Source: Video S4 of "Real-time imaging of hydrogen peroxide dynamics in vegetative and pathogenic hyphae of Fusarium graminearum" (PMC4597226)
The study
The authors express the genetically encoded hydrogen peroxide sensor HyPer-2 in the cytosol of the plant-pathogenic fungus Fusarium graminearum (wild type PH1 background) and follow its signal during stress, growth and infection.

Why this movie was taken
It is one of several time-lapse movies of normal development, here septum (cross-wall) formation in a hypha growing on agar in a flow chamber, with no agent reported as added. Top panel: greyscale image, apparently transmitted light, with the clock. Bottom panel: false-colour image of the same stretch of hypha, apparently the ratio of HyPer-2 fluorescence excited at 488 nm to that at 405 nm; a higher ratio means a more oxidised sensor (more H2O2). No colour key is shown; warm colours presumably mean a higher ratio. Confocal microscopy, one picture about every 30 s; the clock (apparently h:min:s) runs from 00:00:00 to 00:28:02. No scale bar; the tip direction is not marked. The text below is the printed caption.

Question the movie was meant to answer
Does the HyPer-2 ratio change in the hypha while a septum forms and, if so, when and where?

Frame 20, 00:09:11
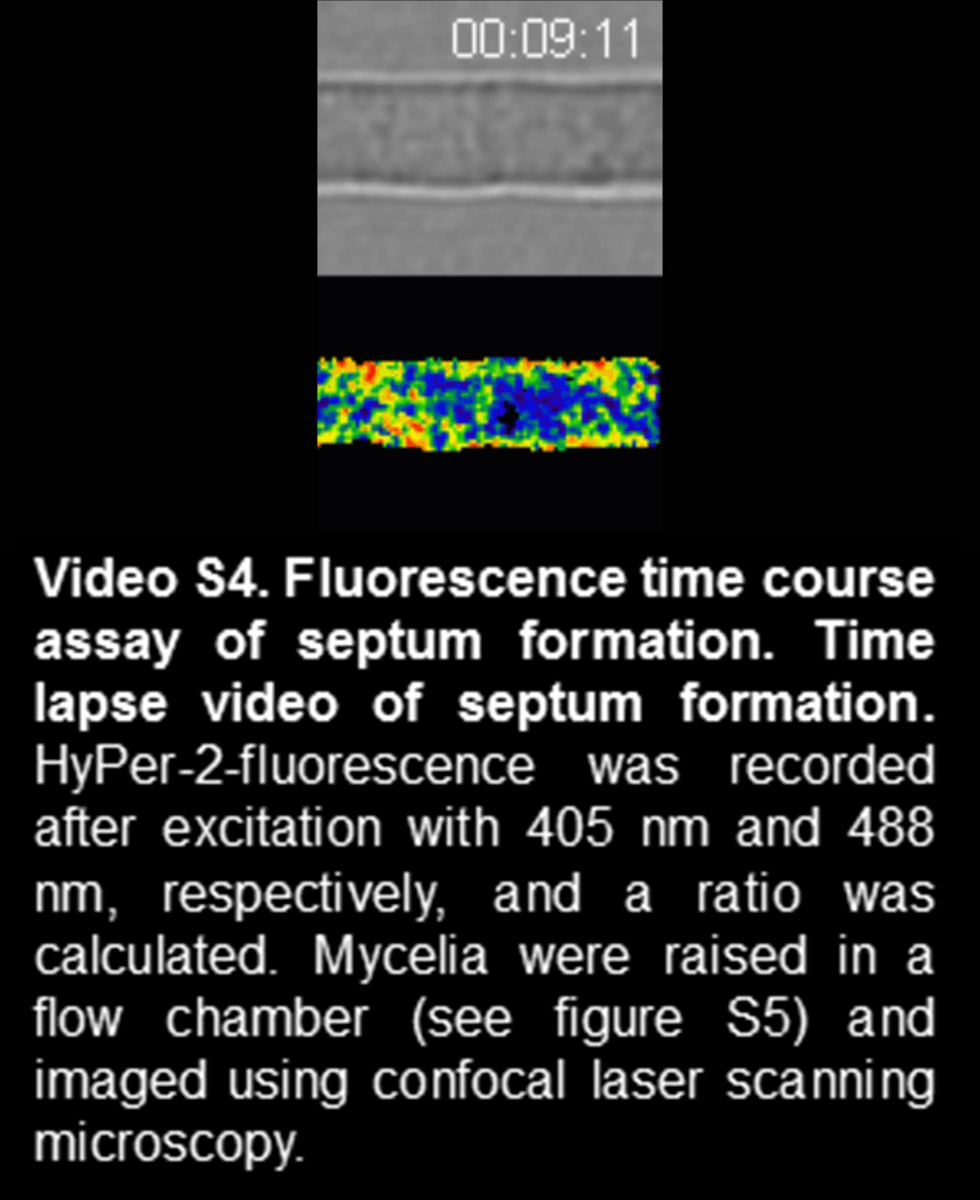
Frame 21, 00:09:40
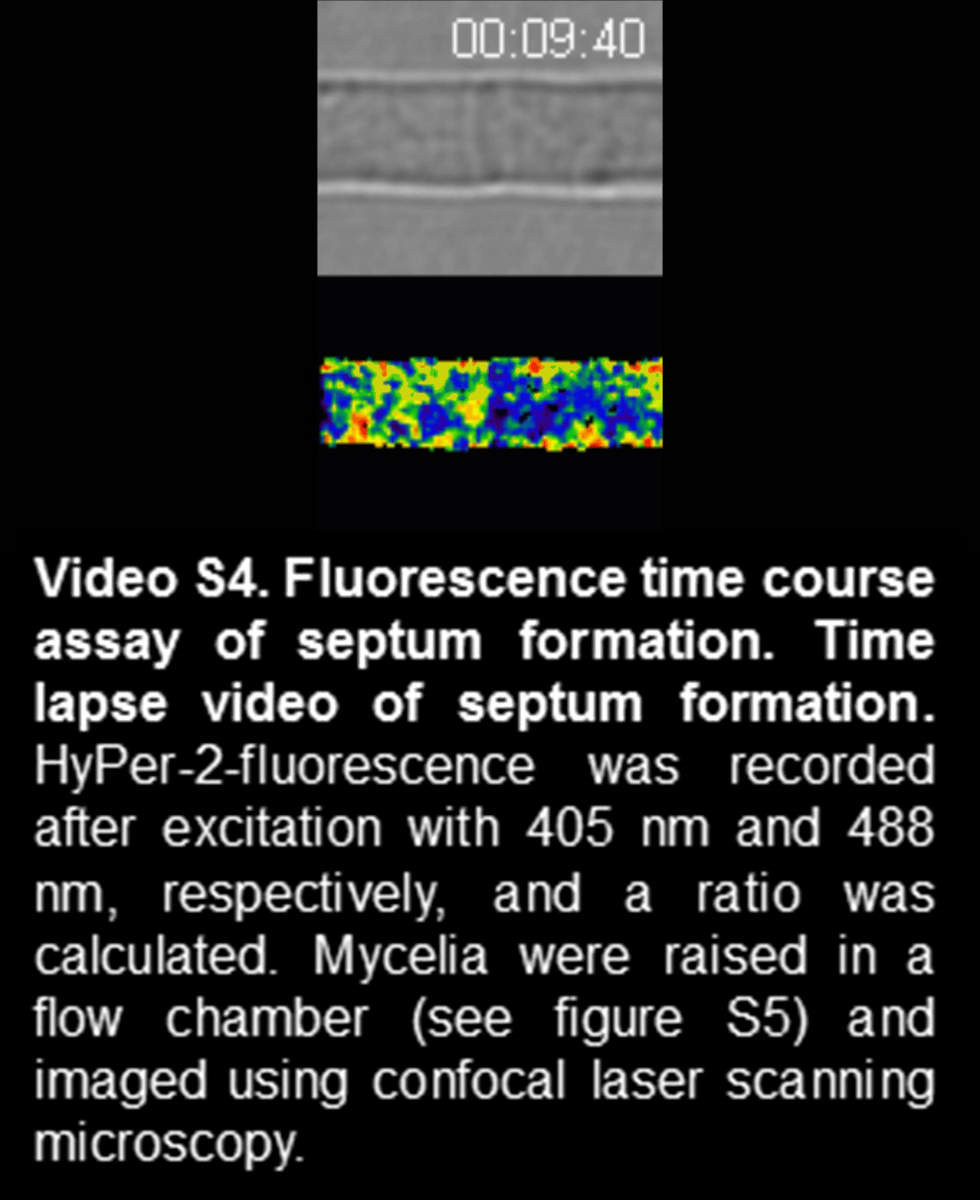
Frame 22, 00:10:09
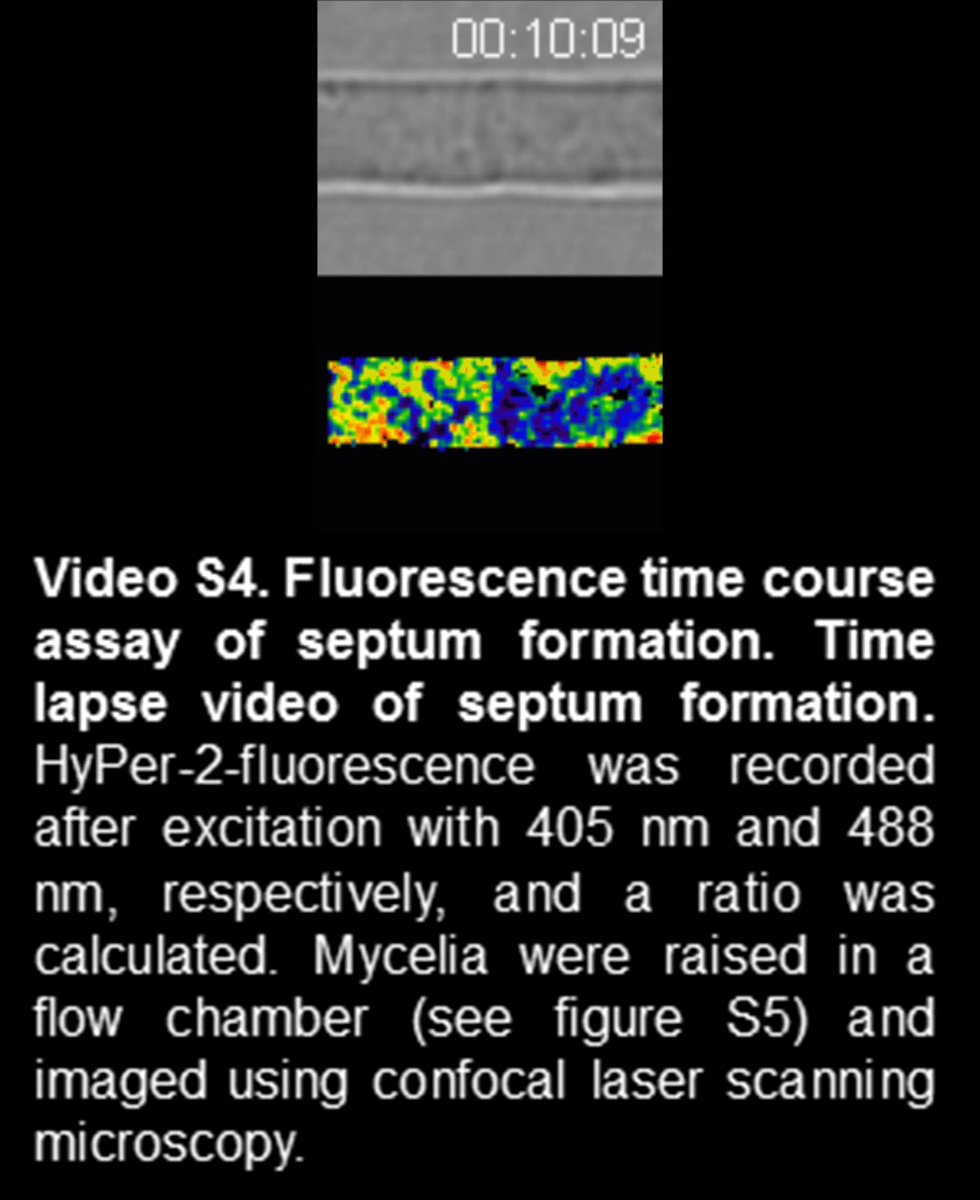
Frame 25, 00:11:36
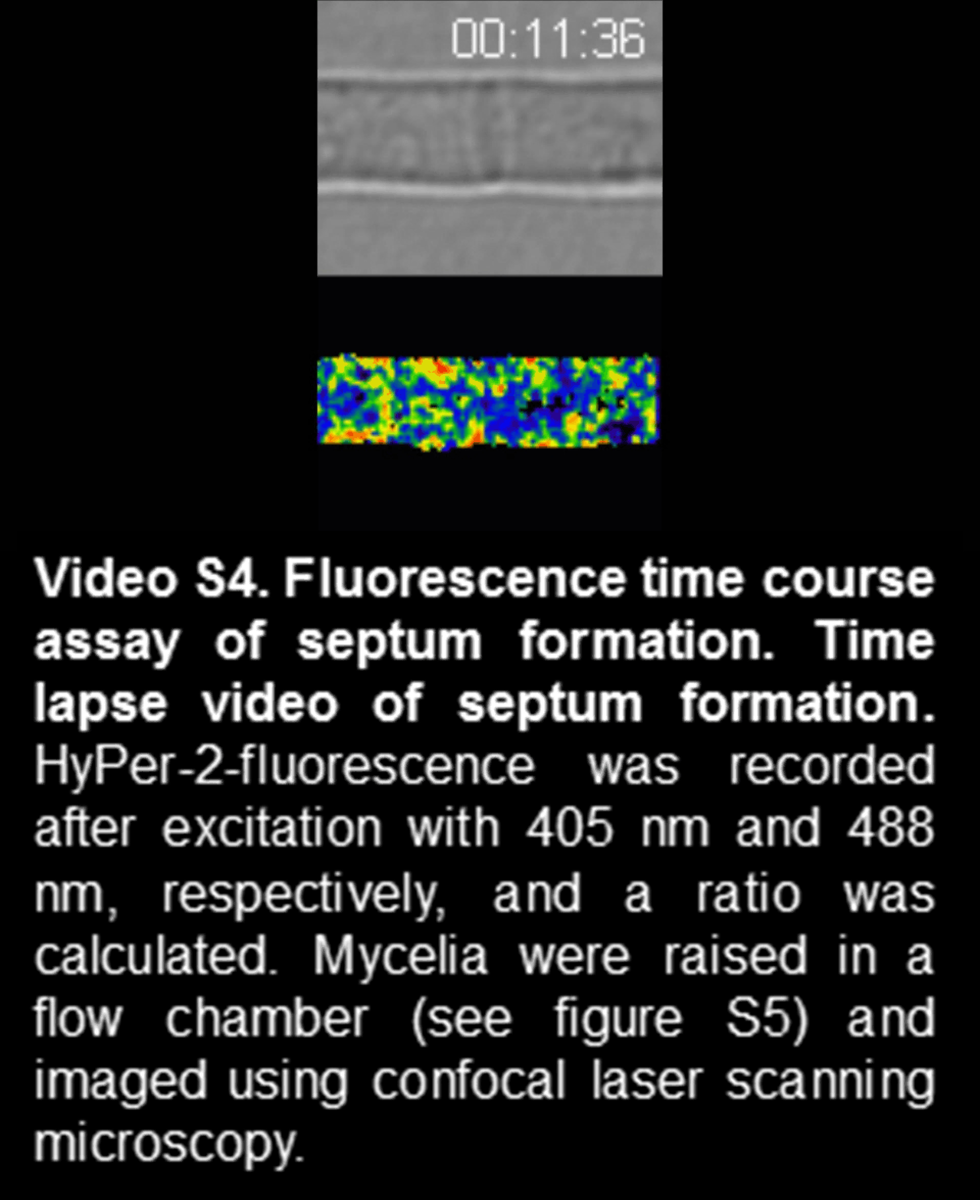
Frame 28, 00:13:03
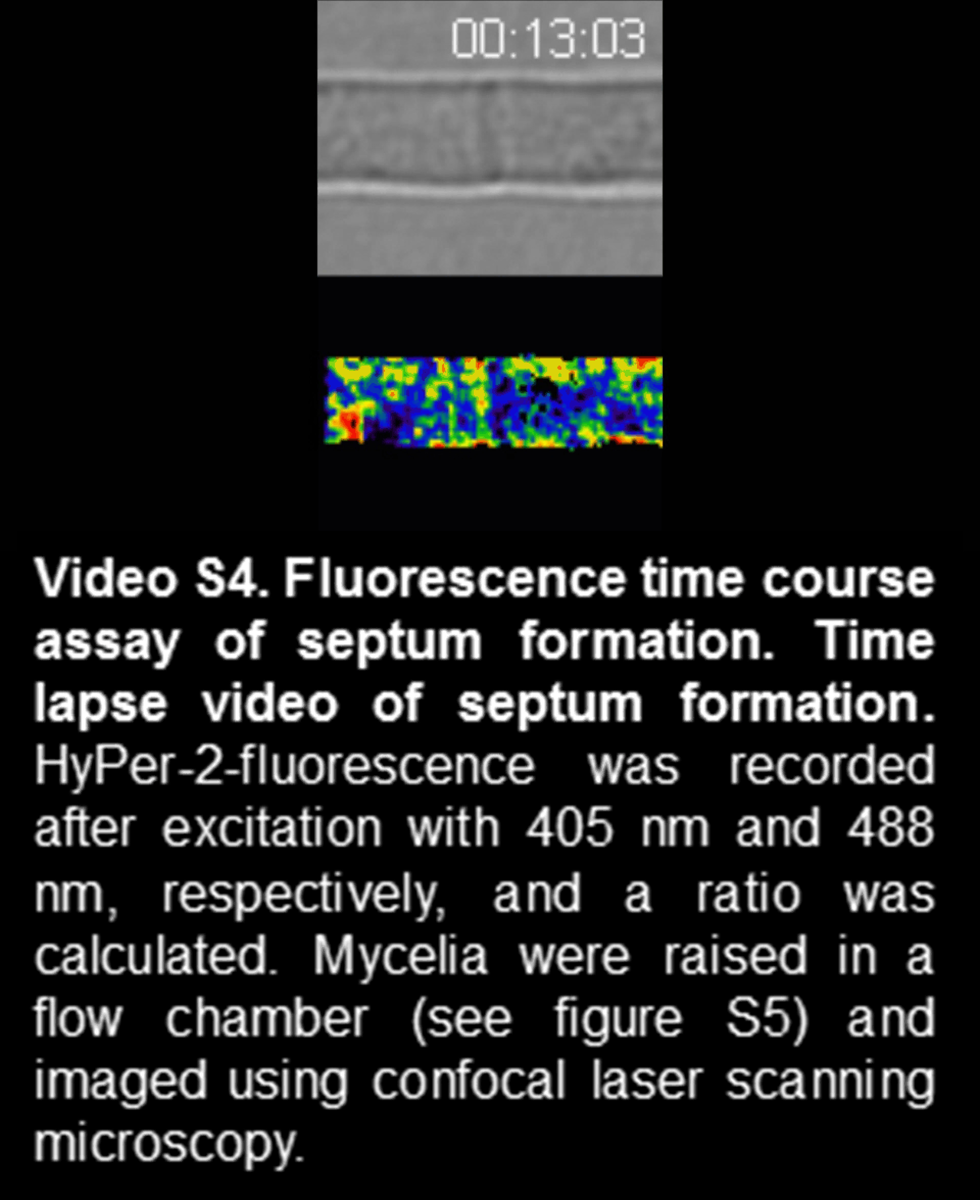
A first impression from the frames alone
A one-sided drop in HyPer-2 ratio begins mid-assembly and keeps its polarity for about 19 minutes. Seen: the ratio is mottled on both sides until about 00:08:13. From 00:09:11 the clump side is lower in most images, often with a straight transverse edge at the septum (00:10:09, 00:13:32, 00:19:49, 00:28:02). Onset coincides with the second septum face appearing and with about half of final septum contrast, so it precedes optical completion. Known: septal pores can be open or closed, and HyPer-2 also responds to pH. Inference: exchange may already be restricted while the septum is building, letting the compartments settle at different peroxide or pH levels. The low side could also be a sub-apical versus apical identity, but the tip direction is not marked. Displaced sensor or weak fluorescence could also produce it, as the zone contains dropouts and fades with distance.

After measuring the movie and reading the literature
Peroxide signal splits across a forming fungal cross-wall
In one fungal thread, the peroxide-sensor ratio on the tip side of a new cross-wall falls below the other side before the wall looks finished, which the authors already reported and plotted.

Raw channels for this movie are not supplied and no exchange measurement exists, so the cause cannot be tested here. What can be tested is whether the ratio splits across the septum, and it does, in the one septum filmed.

Before the cross-wall appears, the two sides of the hypha match. From frame 20 the right side is lower in 36 of 40 images, or 35 of 40 with black dropout pixels removed. Allowing for serial correlation, the change remains far larger than its error. The largest step sits at the septum, and hyphae filmed during tip growth or nuclear division show none of comparable size. Septum contrast is only about half its final value at onset, so the split precedes optical completion.

The details narrow the claim. The rear side rises briefly, then returns to its starting level, while the tip side stays below its own starting level in 40 of 40 later images. The polarity lapses for about two minutes near 21-22 minutes. The difference is strongest along the mid-hypha, absent in the outermost rows, and mostly gone about one hyphal width from the septum. A narrow warm stripe makes the edge look crisper; imperfect overlap of the two excitation images is a likely cause, as a bright flank in the nuclear-division movie suggests.

The paper reports this. Figure 5 plots both regions from this very movie and marks growth direction, so the low side is the tip side. The text gives the nine-minute onset, the rebalancing and the second split, and the Discussion links it to local reactive oxygen and actin. It states six similar experiments and shows one. The pH-only sensor did not change with septation, though in the example shown its posterior trace is higher almost throughout, even beforehand, by roughly 0.07 by eye. That offset goes against a clean reading of absolute polarity; the change in time is what distinguishes HyPer-2.

The first reader's explanation, early restriction of exchange, stays open but is not favoured over a local sink. A closed compartment should be even, yet this one is graded and rebalances. Plugged septa do separate compartments in Aspergillus, but pores in unwounded Zymoseptoria cells are mostly unplugged. Low-fluorescence bias is also not excluded, since Methods mention no background subtraction. The observation is sound for this hypha and is the authors' own published result, so it scores low.

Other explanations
1. Local source or sink of peroxide, 30%. For: decay with distance, early transient rise on the rear side; the paper favours local accumulation linked to F-actin. Against: no enzyme or source imaged.
2. Weak fluorescence or displaced sensor, 25%. For: dropouts rise on the right; ratio there correlates with dropouts (rho -0.76, partly circular because black is also the lowest colour); effect strongest mid-hypha and absent at the edge rows; step shrinks from 0.075 to about 0.06 as dropout borders are removed; Methods describe no background subtraction. Against: most of the step survives.
3. pH, 10%. For: the one SypHer control shown has its posterior trace above the anterior at nearly all time points, including before initiation, by roughly 0.07 (by eye), the same polarity as HyPer-2 (about 0.1). Against: that offset does not change with septation.
4. Channel misregistration, about 5% for the whole effect, likely for the stripe. For: S3 has a raised ratio along one flank, 0.47 vs 0.37. Against: cannot readily give a deficit about 100 px wide.
5. Drift or alignment: rejected after frame 20 (p = 0.74 left margin, 0.11 right). Against that rejection: before frame 20 the difference did correlate with the right margin (rho 0.59, p = 0.01).

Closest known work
PMC4597226 (source, opened): same movie, onset, side and polarity, plus the rebalancing. Left as new: only the measured decay over about one hyphal width and the onset expressed against septum contrast, from one septum.
PMC5519613 (opened): Aspergillus niger; plugging of mature septa and cytoplasmic heterogeneity between compartments. Same idea of divergence across septa; no peroxide, not septa under construction.
PMC5656841 (opened): Zymoseptoria tritici; pores stay open in unwounded cells with ATP. Bears against early full closure; no peroxide measured.
PMC2695808 (not opened; abstract): septal closure in Schizophyllum depends on conditions and position.

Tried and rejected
Chance in a serially correlated trace (true order ranks 1 of 59 shifts); repeated frames (none); dropouts and their borders as the whole cause (0.054-0.071 remains); a standing step in any hypha (S2 and S3 at most 0.022 with width-matched windows); unbroken polarity (rejected); lasting change on both sides (rejected, the left returns to baseline). My earlier wording 'divergence and not only a drop' is narrowed to the early minutes. The earlier S2 and S3 comparison used windows not matched to hypha width; it was redone in a check with the same outcome.

